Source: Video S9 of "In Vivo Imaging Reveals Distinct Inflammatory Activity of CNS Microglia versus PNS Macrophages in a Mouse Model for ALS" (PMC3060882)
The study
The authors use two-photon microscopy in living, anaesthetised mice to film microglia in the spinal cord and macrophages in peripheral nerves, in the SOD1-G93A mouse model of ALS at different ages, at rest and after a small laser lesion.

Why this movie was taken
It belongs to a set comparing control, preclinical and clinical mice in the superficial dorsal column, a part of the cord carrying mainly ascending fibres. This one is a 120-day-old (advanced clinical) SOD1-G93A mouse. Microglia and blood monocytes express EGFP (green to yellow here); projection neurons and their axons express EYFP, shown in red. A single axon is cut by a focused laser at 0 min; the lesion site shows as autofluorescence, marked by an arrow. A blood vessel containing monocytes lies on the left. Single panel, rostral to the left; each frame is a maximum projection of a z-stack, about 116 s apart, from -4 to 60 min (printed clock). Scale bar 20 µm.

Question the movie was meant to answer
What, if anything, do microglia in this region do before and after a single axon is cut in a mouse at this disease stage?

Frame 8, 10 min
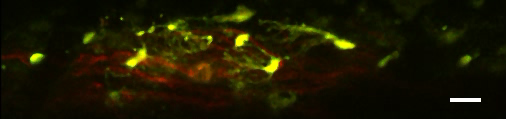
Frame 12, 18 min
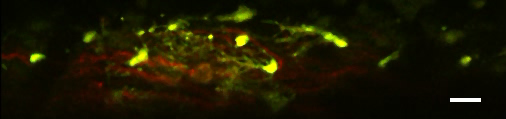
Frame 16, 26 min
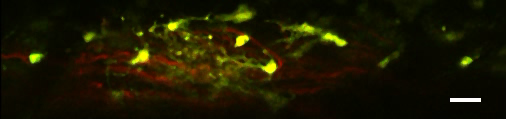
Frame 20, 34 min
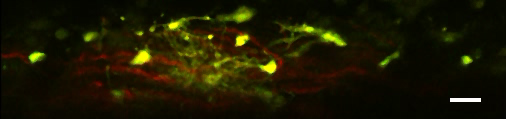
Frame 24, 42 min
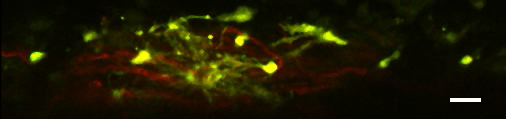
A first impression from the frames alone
Microglial tips arrive early but pause beside the damage before closing the collar. Frames: the branched cell's leading arm comes within a few micrometres of the lesion edge by about 16 to 18 min. It then gains little ground until about 32 min, while its tip thickens, flares (28 to 30 min) and slims. The ring closes only at about 40 to 44 min. Much of the late EGFP build-up is therefore a delay between arrival and closure, and travel distance does not explain it. This refines the summary, which gave distance as part of the delay. Established: in healthy CNS, processes converge on a laser lesion within minutes and then form a containment. Inference: approach and closure may be separate steps. The second could be limited by the physical state of the heat-altered tissue, receptor desensitisation or a switch to adhesion and membrane spreading, and it might be the step altered by disease.

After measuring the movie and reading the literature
One microglial arm hesitates before the lesion
In one late-stage ALS mouse, the single microglial arm that was tracked nearly stopped for about 8 minutes some 8-9 micrometres short of a laser lesion and then crept in, but other processes kept arriving and a healthy-mouse movie took longer to go from first contact to a full ring, so a separate or disease-altered closing step is not shown.

What cannot be tested comes first: the movie is a projection of one clinical animal, so depth, disease effect and cause are all open.

When a single axon is cut, nearby microglia push processes toward the wound and wrap it. The first reader proposed that processes arrive by 16-18 min, wait beside the damage until about 32 min, and then close the ring, as if arrival and closure were separate steps.

Part of this is seen. The one arm tracked, the brightest of the branched cell, stays 9.0 to 8.1 um from the lesion edge between 16 and 24 min (7.8 um in a second tracker). It then moves in steadily, 6.1 um at 28 min, 4.0 at 32, 2.1 at 36, 0.7 at 42. The pause is half as long as claimed and further out, and during the supposed flare at 28-30 min the tip is already advancing.

The wound does not wait for this arm. At the lower threshold, fronts in all four caudal sectors are within 2-4 um by 20 min, and close-ups show blurred processes from another depth gathering below the lesion. Rim cover goes from a quarter to three quarters in 6 min, done by 30-34 min. What looks like closure at 40-44 min is mainly brightening. An orange stump of the cut axon can be mistaken for an arriving arm.

Is the last stretch slow? On the median, yes: 6-10 min for 10 to 5 um in eight of nine settings against 2-6 min for 15 to 10 um. But individually the slowing holds in only about four or five of eight sectors, and dim leading tips could be missed.

Other movies cut both ways. Healthy S2 and preclinical S8 cross the last 10 um faster. Yet S2 takes 12-22 min to go from a quarter to three quarters covered, longer than here. A lag between contact and closure is therefore not special to disease, which is the outcome the reader named as refuting. S7 could not be measured, and no tip was tracked in any of the three.

The simplest account is ordinary convergence by many processes with one thick arm hesitating, perhaps partly in depth. Fading cue, adhesion, desensitisation and heat-altered tissue are all untested. The paper's Figure 3 shows only 3 and 60 min and finds no group difference. The nearest opened paper measured convergence fronts by sector and completion near 8 min in slices; another found constant front speed in cortex. I found no description of such a pause, but one arm in one animal is little more than variation within a known response.

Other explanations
1. Separate closure step (adhesion, receptor desensitisation, heat-altered tissue): about 10%. For: the thick arm's stall; rim keeps thickening at the high threshold to the end. Against: stall is 8-9 um outside the visible lesion and ends by itself; other fronts advance; no perturbation exists. A heat-altered zone larger than the glow cannot be excluded.
2. Projection effect, the arm moving in z while looking still: about 20%. For: maximum projections; a blurred second layer arrives at the same time. Cannot be tested here.
3. Measurement artefact: about 5%. Dim tips missed would exaggerate front slowing; it would not produce the tracked arm's stall, on which two trackers agree.
4. Disease effect on the last step: not supported by these movies. For: S2 and S8 cross the last 10 um faster (S2 10-5 um 1-2 min, 5-2 um 1-5 min; S8 2-3.5 min and 2-3.5 min). Against: healthy S2 has the longer contact-to-cover lag (12-22 min against 6), which is the reader's own refuting outcome; S2 is another column; the paper finds no clinical difference in dorsal column.

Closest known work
Nearest: PMC6916289 (opened). Laser ablation in hippocampal slices; measures clear area inside the converging front and distance to the front by sector; convergence complete about 8 min after ablation, about 15 min for an ADP pipette. Same: sector-front measurement; longer growth distance means later arrival. Differs: slice; no stall in passages read. Left as new: only one arm's 8-min hesitation, in one animal.
PMC6513965 (opened): in vivo cortex; front approaches photodamage at constant velocity, about 1.7-2.5 um/min awake. Differs: no slow last stretch.
PMC10929239 (opened): ATP pipette in slices; APOE4 processes slower and generally not converged by 30 min. Same: late convergence with a disease-linked genotype. Differs: no laser, no two-step claim.
PMC4634193 (opened): velocity to a laser lesion unchanged after status epilepticus.
PMC4424843 (opened): bulbous endings advance to laser injury; peak velocity lower after LPS.
PMC3428282 (opened): same laboratory; methylene blue suppresses the 60-min response.
PMC13476746: title and abstract opening only.

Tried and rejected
'Slowing on all open sides' was withdrawn: sector by sector it holds in only 4 of 8 or 5 of 8. Rim cover in S7 invalid, saturated at once because the lesion glows green and a cell sits there; its kymographs show green building at the edge within about 10 min but no clean front. Rim cover in S8 contaminated by a neighbouring cell and a shift of view around the lesion frame. Far-cell arrest as a test of a fading cue: box edge limits reach. First-arrival maps: qualitative only. One script failed with a syntax error.

